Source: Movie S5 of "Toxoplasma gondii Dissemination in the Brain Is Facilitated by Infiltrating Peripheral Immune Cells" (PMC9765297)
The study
The authors infect mice with the parasite T. gondii and use 2-photon imaging through a cranial window in living animals to follow parasites and host cells in the brain, asking how the parasite spreads within brain tissue.

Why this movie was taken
It is part of the test of whether microglia, the resident macrophage-like cells of the brain, could carry parasites, and whether infection alters their behaviour. The mouse expresses GFP under the CX3CR1 promoter, which labels microglia (shown in white; some infiltrating monocytes and lymphocytes express it at lower levels). The parasites are type II T. gondii expressing tdTomato (red). The mouse is at 6 days postinfection. The movie is a single panel following one infected microglial cell, with its cell body and branched processes, with a vacuole of parasites. Frames are 20 s apart (3 per min) for 40 min. Recordings were binned and motion corrected. No scale bar or clock is printed in the frames shown.

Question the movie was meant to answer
What, if anything, do the cell body, the processes and the parasites of an infected microglial cell do over the imaging period?

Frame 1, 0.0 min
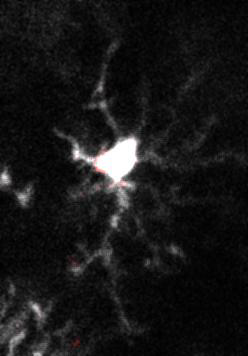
A microglial cell, the brain's resident macrophage, is hosting Toxoplasma six days after infection. In healthy brain, microglia hold the cell body nearly still while their processes extend and retract within minutes, driven by actin and steered partly by purinergic signals from nearby damage. Toxoplasma lives inside a parasitophorous vacuole, divides there every several hours, and eventually lyses its host. In other work, infected dendritic cells and monocytes become hypermotile, so the test here is whether an infected microglial cell likewise moves off, which could carry parasites through tissue, or stays put, and whether its processes keep surveying.

At the start the cell is still ramified: CX3CR1-GFP fills a compact soma and long, branched processes reaching out in most directions, rather than the rounded or polarised shape expected of a migrating cell. The soma looks somewhat large and angular, perhaps from the vacuole or from activation, though its GFP is saturated. That saturation also hides most of the parasites' tdTomato, which shows only along the soma's edge and at the base of the lower processes, so parasite number and vacuole outline cannot be judged. Fragments of GFP-positive cells nearby are probably neighbouring microglia, with infiltrating monocytes possible. One frame cannot show motility.

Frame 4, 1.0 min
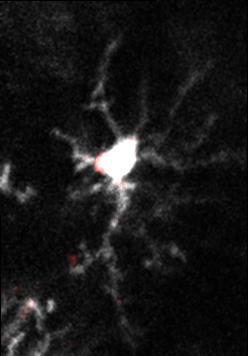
The infected microglia keeps its soma anchored while reshaping its processes, the division of labour expected of a surveying cell. Over one minute the soma holds its position and angular outline, with no leading edge or trailing tail, though a minute is too short to exclude slow migration. Beside it, the short lateral process grows a stubby second branch over successive frames, turning a single arm into a fork, while the swelling at its original bend thins. Local actin polymerisation probably pushes out the new branch, perhaps drawing on membrane and cytoplasm from that swelling. The other main processes keep their layout; the clearer process on the opposite side could simply have come into focus.

The parasites' tdTomato stays along the same edge of the soma, giving no sign of egress. A separate faint tdTomato patch persists near a tip of the lower process; it could be a parasite, parasite debris or autofluorescence, and the process does not visibly engulf it.

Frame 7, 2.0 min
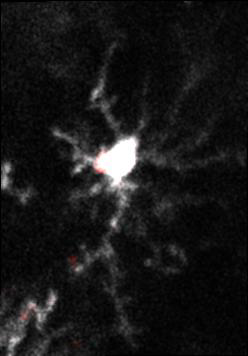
The infected microglia is still remodelling fine branches around a fixed soma, and several of its processes change independently. The upper process pushes out a short side spur opposite its existing twig; the spur is clearest about 40 s in and already fainter by the end, while the shaft just beyond thickens. This looks like a probing filopodium-like protrusion built on transient actin, although a tilt out of the focal plane could also dim it. The forked lateral process loses its elbow and straightens with its tip nearly in place, as if under tension, and its newer branch persists, supporting real growth. A small bump also appears on the soma beside the parasite signal.

A neighbouring GFP-positive cell extends a blunt arm over the same minute, so this activity is not unique to the infected cell. The parasites' tdTomato remains at the same soma edge, and the distant patch has not been drawn in.

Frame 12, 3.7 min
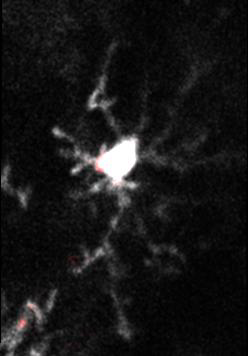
The infected microglia keeps surveying from a fixed soma, adding and reshaping branches at several sites at once. The lateral process gains a third, fainter twig between its two arms, appearing from about 3.0 min and still present at 3.7 min, while the outer arm's tip swells into a small bulb. Bulbous tips in surveying microglia are often sites of membrane and actin turnover or of contact with a target, but no target is labelled here. The long lower process draws its tip back slightly and ends in a similar bulb, with a dimmer shaft behind it, so extension and retraction run side by side.

The upper process bends into a sharper elbow, and its side spur is clear again, so my earlier reading of it as transient was probably wrong. The small soma protrusion beside the parasites also persists.

The parasites' tdTomato stays at the same soma edge. Separate tdTomato signal in the lower neighbouring GFP-positive structure is brightest at the end, but it flickers and cannot establish a second infected cell.

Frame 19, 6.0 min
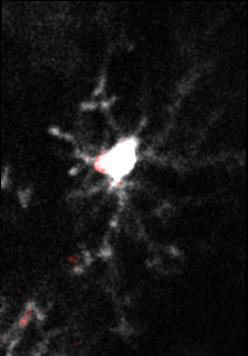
The infected microglia now retracts some branches while extending others, so surveillance continues as turnover around a soma that still does not move. The protrusion beside the parasites, which I had called persistent, is gone by 5.3 min. The third lateral twig also fades, and the lower lateral arm condenses into a bulb on a thin neck, probably as local actin reorganises and cytoplasm redistributes. Meanwhile the upper process pushes a side branch outward from its elbow, clear by 5.3 min and held to 6.0 min, and a short process on top of the soma becomes thicker and better defined. The long lower process becomes beaded and its end dims, which could be thinning or a shift out of focus.

The parasites' tdTomato keeps to the same soma edge. The separate patch stays near the forked tips of the lower branch without visible engulfment. tdTomato in the lower neighbour recurs at one site throughout, making a real source likelier than I allowed, though not proving infection.

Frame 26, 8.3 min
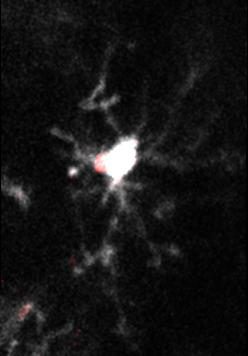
The infected microglia keeps its soma in place while it redistributes cytoplasm among its branches and replaces short protrusions. The lower lateral arm's bulb becomes compact and bright, with no visible neck by the end. It probably hangs on a tether too thin to resolve, although pinching off or a neck outside the focal plane is possible. The outer lateral arm does the reverse, losing its terminal swelling from about 7.3 min while keeping its length, so such bulbs look reversible.

Near the parasites, a small bud rises from the soma by 6.7 min and subsides by 8.3 min, a sign of brief local membrane activity. The short process on top of the soma thins, while a short spike emerges underneath from about 7.7 min; local actin turnover could drive both. The lateral neighbour's two GFP-positive fragments become one continuous arm, by extension or by entering focus.

The parasites' tdTomato stays at the same soma edge, without visible egress or transport along a process.

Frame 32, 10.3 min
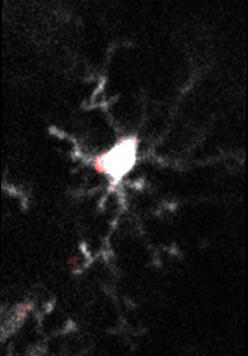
The infected microglia dismantles one branch while reinforcing its sibling, with the soma still fixed. The bright bulb on the lower lateral arm shows a faint tether at 8.7 min, which argues against the pinching off I raised. It then shrinks from 9.0 min and is nearly gone by 10.3 min. Over the same period the outer arm brightens and its tip swells again, confirming that such bulbs are reversible. Cytoplasm may drain from one arm into the other, though the bulb could also be leaving focus.

Beneath the soma, a short side process gains a bulbous tip and the recent spike persists. On the lower process, the fork tip near the separate tdTomato patch lengthens and brightens by 10.0 min, so two tips now flank the patch. This could be targeted contact, but neither tip encloses it and chance surveying remains possible.

The lower neighbour's slender twig also gives way to a rounded bulb, so this remodelling is not confined to the infected cell. The parasites remain at the same soma edge, but their tdTomato, a thin rim at the start, is now a cap with about twice the visible area. Its outer border has not moved; the GFP over it has dimmed. Masking cytoplasm has therefore probably thinned or left focus, which reveals more of the parasites without any of them moving or dividing.

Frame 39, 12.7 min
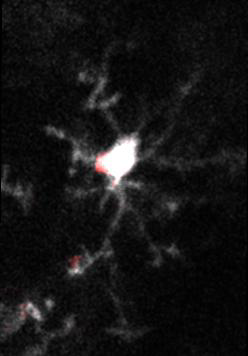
The infected microglia changes how it contacts the separate tdTomato patch, withdrawing one fork tip and building up the other. The upper tip shortens and dims from about 11.0 min. Meanwhile the lower tip thickens into a bright bulb against the patch and holds there to 12.7 min, with partial overlap. Sustained swelling at one spot makes real contact likelier than chance surveying, perhaps through local actin assembly and receptor binding. However, the patch stays put without clear enclosure, so phagocytosis is not shown.

Elsewhere, turnover continues. A second side branch, higher on the upper process than the one at the elbow and faint at 10.3 min, acquires a rounded tip by 12.3 min, while the bulb beneath the soma collapses to a thin twig. The lower lateral arm, which I had described as dismantled, shows a small tip again from 12.0 min, so it may have regrown or only left focus.

The soma remains anchored, and its parasites keep to the same edge without egress, so the host is active but still not carrying them anywhere.

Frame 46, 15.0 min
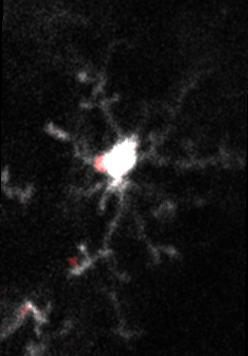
The infected microglia reverses its contact with the separate tdTomato patch, regrowing the fork tip it had withdrawn while the tip against the patch loses its compact bulb. The upper tip brightens at 14.0 min and forms a distinct twig with a bulbous end by 15.0 min, while the lower tip becomes more elongated. Two tips flank the patch again, but neither encloses or moves it, so this looks more like repeated probing than the progressive engagement I favoured earlier.

Elsewhere, the cell redistributes its cytoplasm. The lower lateral arm disappears by 14.0 min as the outer arm's end swells into a thick club behind a dimmer shaft, and a thin twig beneath the soma gains a rounded end. Local actin turnover and cytoplasmic flow probably drive both, though focus could contribute. A tip on the far lower side broadens into a faint, ring-like shape; a cup is possible, but no target is visible.

The soma and its parasites remain in place.

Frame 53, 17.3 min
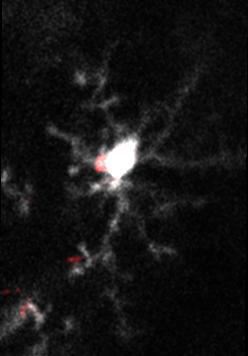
The infected microglia shifts its lateral branching back toward the fork it had lost, drawing down one arm as it regrows the other. The outer arm's club thins steadily from 15.0 to 16.7 min with little change in reach. From 16.0 min a branch descends from its elbow, and by 17.3 min a compact bulb sits at its end with no visible neck. This sequence supports real regrowth of the lower lateral arm rather than focus drift alone. Cytoplasm probably moves between the arms as actin at the new tip reassembles.

Under the soma, the round-ended twig withdraws by 16.7 min while the process beside it thickens and brightens at its base. On the side away from the parasites, the faint ring-like structure becomes a slender line, which weakens the idea of a phagocytic cup.

Two tips still flank the separate tdTomato patch without enclosing it. The soma stays anchored, and its parasites keep to the same edge.

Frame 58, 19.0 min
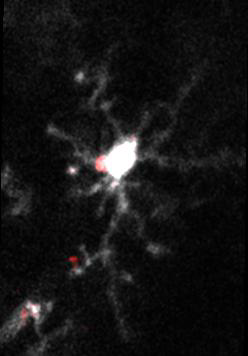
The infected microglia swells the tip of a short twig on its lower process while its fork tips form a C-shaped cradle beside the separate tdTomato patch. The twig's round end was already there at 15.7–16.3 min and had faded by 17.3 min. It is faint at 17.7 min, distinct by 18.3 min and bright by 19.0 min at the same spot, with little change in length. This is a repeated swelling in place rather than a new outgrowth, probably cytoplasm pooling in the tip as actin reorganises, although the tip could also dip in and out of focus. The cradle is clearest at 18.3 min, with the tdTomato extending at times to the lower tip. This makes contact likelier and resembles a shallow phagocytic cup, but the cradle stays open and the patch is not drawn in, so repeated probing remains possible.

On the far lower side, a two-armed tip condenses into a bulb by 17.7 min, while a thin twig reappears beneath the soma by 18.7 min. The regrown lateral bulb brightens without a visible neck, as its predecessor did.

The soma stays anchored and its parasites keep to the same edge, so this local remodelling produces no transport.

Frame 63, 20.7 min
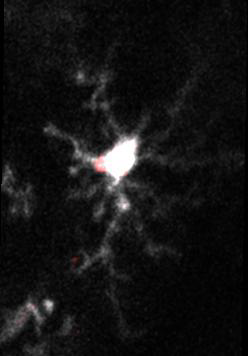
The infected microglia drains the swollen tip on its lower process again and flattens its cradle beside the separate tdTomato patch, so neither structure was a lasting commitment. The twig's rounded end fades in place from 19.7 min, leaving a thin stub by 20.7 min; this repeats the swelling and fading seen at the same site a few minutes earlier. The cradle still curves at 20.0 min, but its upper tip then shortens and dims while the patch stays put. This weakens the phagocytic-cup reading and favours repeated probing. The patch dims too, but so does the tdTomato in the lower neighbour, so a slight focus shift may contribute and digestion need not be invoked.

The lateral bulb dims as a neck joins it to the thickening outer arm by 20.3 min, and a bridge links the upper bulb to its shaft at 20.0 min. Both bulbs were therefore probably tethered all along, with cytoplasm able to spread back along the neck. The far lower bulb likewise thins into a slender tip, while a bead condenses near the lower process's base.

The soma and its parasites remain in place.

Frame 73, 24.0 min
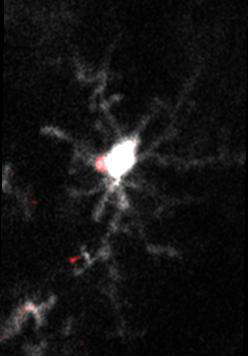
The infected microglia converts several bulbous tips back into extended branches, while its soma and parasites stay put. The upper bulb holds until about 22.3 min, then spreads into a slender branch joined to its shaft by 24.0 min. The short hooked spur nearby, long shrunken, lengthens again at the end. The lower neighbour does the same, its isolated bulb becoming a continuous arm by 23.3 min, so this conversion is not peculiar to the cell followed here; because tdTomato recurs in that neighbour, it cannot stand as an uninfected control. Spreading of pooled cytoplasm as actin extends the tip probably explains both, although a focus shift could reveal a hidden neck.

Turnover continues elsewhere: the lower lateral bulb fades by 23.0 min as the outer arm's end thickens into a club, and the short process on top of the soma lengthens.

The fork's upper tip regrows from 21.3 min, again flanking the separate tdTomato patch without enclosing it. The patch flickers but is back at full brightness by 21.0 min and bright at 24.0 min, so its earlier dimming was not lasting loss, which argues against digestion.

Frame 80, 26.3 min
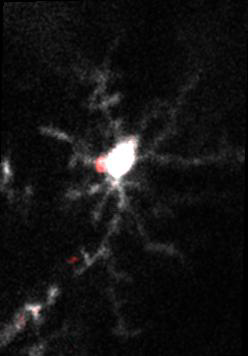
The infected microglia shifts its branching around the parasite-bearing side of the soma, filling out one process as its neighbour thins, while the soma stays anchored. The thin sideways twig beneath the soma gains a bright bead at its base by 25.3 min, and a second swelling sits farther out by 26.3 min. Over the same period the thicker process beside it narrows and dims. Cytoplasm is probably being redistributed as local actin turns over, though a small tilt in focus could mimic the exchange. A short hook descends from the base of the lateral arm, clearest at 25.7–26.0 min and fainter by 26.3 min, perhaps a brief attempt to rebuild the lower arm.

The upper process loses its slender outer branch as its hooked spur thickens. The lower neighbour's arm condenses back into a bulb, again showing that this remodelling is reversible and shared.

The parasites keep to the same soma edge. The separate tdTomato patch flickers without being enclosed.

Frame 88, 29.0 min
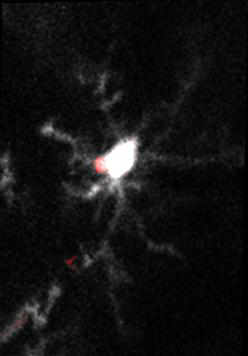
The infected microglia concentrates cytoplasm at selected branch sites while thinning others, and its soma still does not move. The outer lateral arm forms a rounded tip by 27.3 min and keeps it to 29.0 min without reaching farther, so it is remodelling its end rather than advancing. Beneath the soma, the sideways twig loses its outer swelling as its base thickens, then curves into a continuous arc by 29.0 min, while the thicker process beside it keeps fading. Local actin turnover and cytoplasmic flow probably drive this exchange, although focus could contribute to the fading.

The fork's lower tip shortens beside the separate tdTomato patch, leaving a compact swelling nearby by 29.0 min. The patch stays put outside it, which again favours probing over uptake. The lower neighbour's bulb rejoins its arm by 29.0 min, repeating the cycle seen earlier.

The parasites remain at the same soma edge, with no egress or movement into a process.

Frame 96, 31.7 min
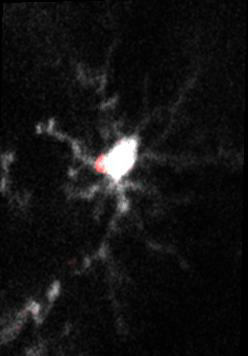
The infected microglia splits the end of its outer lateral arm while starting the lower arm again, so it keeps rebuilding the same fork around a fixed soma. The rounded tip sends up a spur by 29.3 min, becomes a two-pronged end by 30.0 min, blunts by 31.3 min and is forked again at 31.7 min. Local actin probably builds and trims these prongs within a minute or so, although focus may exaggerate the blunting. Below the arm's elbow, a faint swelling at 30.7 min condenses into a compact bulb by 31.7 min, the third time a bulb has formed on this side. This suggests a favoured branching site.

Beneath the soma, the sideways twig dims as the main lower process swells into a bead from 31.3 min, consistent with cytoplasm shifting between them. The lower neighbour's arm again condenses and then elongates.

The parasites hold the same soma edge. The separate tdTomato patch dims at the end without being enclosed, and it has recovered from such dips before.

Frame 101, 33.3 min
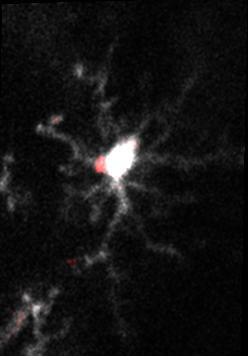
The infected microglia rebuilds one prong at the end of its outer lateral arm while abandoning the lower arm again. The two-pronged end blunts by 32.3 min. A bead then appears beside the tip at 32.7 min, lengthens by 33.0 min and stands apart from the arm at 33.3 min, probably on a tether too thin to resolve. A speck of tdTomato in the bead appears only in the last frame; similar single-frame specks occur elsewhere, so this is no evidence that a parasite moved there.

The lower lateral bulb fades from 32.3 min, leaving only a faint trace: the site may be favoured, but its branches do not last. The upper process condenses its side branch into a bulb by 33.0 min, while the bead on the main lower process peaks at 32.0 min and then spreads along the shaft, as if pooled cytoplasm were flowing back.

The separate tdTomato patch has brightened again, with a gap now between it and the fork tip, further favouring probing over uptake. The soma and its parasites remain in place.

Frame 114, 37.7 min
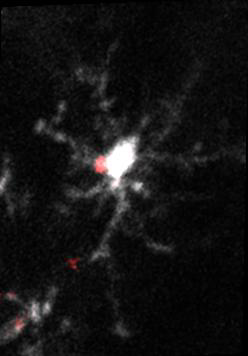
The infected microglia draws its fork tip back from the separate tdTomato patch while extending or swelling branches elsewhere, so the long-probed target has not been captured. The tip still reaches toward the patch at 35.3 min, then shortens into a stub by 37.7 min. The patch stays where it was and remains bright, so this is release rather than uptake, and it strengthens the probing interpretation.

The lower lateral arm, abandoned at 33.3 min, forms a compact bulb again by 34.0 min. The bulb is brightest near 35.0 min and gone by about 36.7 min, another short-lived return to the favoured site. On the outer lateral arm, the separate bead holds until 37.0 min and then becomes a slender twig joined to the shaft, supporting the unresolved tether I proposed. Its tdTomato speck was already gone by 34.0 min, so no parasite had moved there. Beneath the soma, the sideways twig thickens, and on the opposite side a swelling appears by 36.3 min and condenses into a bright bulb. The thin descending process also gains a swollen end by 37.0 min. Local actin turnover and cytoplasmic flow probably drive these changes, with some focus contribution possible.

The soma stays anchored, with its parasites at the same edge.

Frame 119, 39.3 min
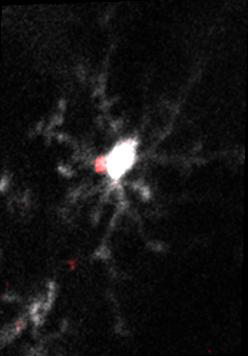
The infected microglia starts its lower lateral branch yet again while its soma stays put, so near the end of the recording it is still surveying rather than migrating. A faint swelling appears beside the parasite-bearing edge at 38.0 min, becomes a compact bulb by 38.3 min and elongates by 39.0 min. This fifth bulb on that side strengthens the idea of a favoured branching region, though its neck is unresolved and focus may contribute. On the opposite side, the bright bulb spreads into a short curved branch, and its swelling lies farther out by 39.3 min, as if cytoplasm follows an actin-driven extension. A thin twig also descends beneath the soma from about 38.3 min. The outer lateral tip loses its bulb, and the lower neighbour extends an arm again.

The separate tdTomato patch remains outside the blunt fork tip, so its capture is still not seen. Across nearly 40 minutes, the host's processes turn over continually but its parasites keep to one soma edge, without visible egress or transport. This does not exclude slower movement or migration by other infected cells.

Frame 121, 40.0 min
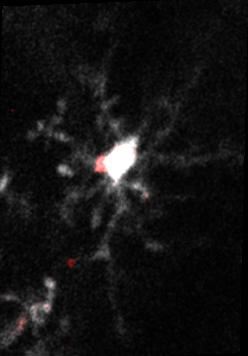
The infected microglia ends the recording still surveying, with its soma anchored and its processes turning over. The outer lateral arm becomes beaded, with rounded swellings at both prongs by 39.7 min, while the lower lateral bulb compacts and stays bright without a visible neck. On the opposite side, the curved branch slims, and the shaft behind the far lower tip fades. Cytoplasm is probably pooling and draining as local actin turns over, although focus could contribute to the fading. The lower neighbour condenses its arm's end into a bulb that remains joined by a shaft, again supporting tethered bulbs and remodelling shared between cells.

A tdTomato speck on the curved branch appears only in the last frame, so it is not evidence of parasite transport. The separate patch remains uncaptured beyond the fork tip. The parasites, a thin rim at the start, now show as a filled, rounded body with about 2.5 times the visible area, inside the same outer border. GFP over them has fallen by about a third while the long process on the far side barely dims. That points to local thinning of masking cytoplasm or a slight focus change rather than parasite growth or movement. Over 40 minutes, this infected cell keeps its process motility but does not migrate, and its parasites stay at the same soma edge without visible egress. For this cell and timescale, that argues against a hypermotile carrier.

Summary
Microglia survey brain tissue by extending and retracting processes, usually through local actin turnover, while the soma stays nearly still. This infected microglia kept that pattern for 40 min. Its soma outline shifted by no more than about 5% of its width. The parasites' tdTomato stayed at the same soma edge, but changed from a thin rim to a filled, rounded body with about 2.5 times the visible area; most of the gain came by about 11 min. Its outer border stayed fixed while GFP over it fell by about a third, so masking cytoplasm probably thinned or shifted out of focus. Parasite movement or division need not be invoked, and saturated GFP may still hide part of the vacuole.

Its processes turned over within minutes. The lateral process forked by 1.0 min, and its lower arm formed compact bulbs near 8, 19, 31.7, 35 and 38–40 min, with fainter tips between. A twig on the lower process swelled at its tip at 15.7 and again at 18.7 min, in the same place, and was a stub by 20.7 min. Fork tips flanked a separate tdTomato patch, formed an open cradle at 18.3 min and withdrew by 37.7 min without capturing it. Cytoplasm probably pooled in these tips and then spread back along the branches, with focus shifts contributing to some changes.

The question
The movie answers clearly for this cell over 40 min. The soma does not migrate. Motion correction alone could hide movement of the brightest cell, but the separate patch and the lower neighbour also stay within a few per cent of a soma width to about 10% of where they began. By contrast, another movie of the study shows an infected cell crossing about three of its own lengths in 16 frames (8–16 min). The processes remain motile, with lateral remodelling clearest at 8.3, 19.0 and 40.0 min. The parasites stay at one soma edge, without visible egress or transport into a process; isolated tdTomato specks did not persist.

In culture, infected primary microglia round up and become hypermigratory (PMC6436526). This cell does neither, so the culture response is not inevitable in brain tissue. The movie answers only partly whether infection alters microglial behaviour or whether microglia carry parasites. One cell without a confirmed uninfected control cannot show normal surveying speed, and slower migration, later lysis or motility in other infected cells remain possible.

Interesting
1. The lower lateral arm repeatedly formed bulbs in one region near the parasites, at least five times. This could mark a favoured actin assembly site or a local attractant. I am fairly confident of the recurrence, less so of each regrowth, and unsure of any link to the parasites. Volumetric imaging with an actin reporter, comparing infected and uninfected cells, would test it.

2. Fork tips repeatedly approached the separate tdTomato patch and then withdrew. This suggests probing without uptake, but contact is uncertain and the patch could be a parasite, debris or autofluorescence. Spectral imaging, parasite-surface staining and P2Y12 or phagocytic-receptor blockade would help.

3. The lower neighbour contains recurring tdTomato. It may also be infected or hold parasite debris, so it cannot serve as an uninfected control for the shared remodelling. My confidence in a real source is moderate, and in infection low. Three-dimensional imaging with vacuole-marker staining would distinguish them.

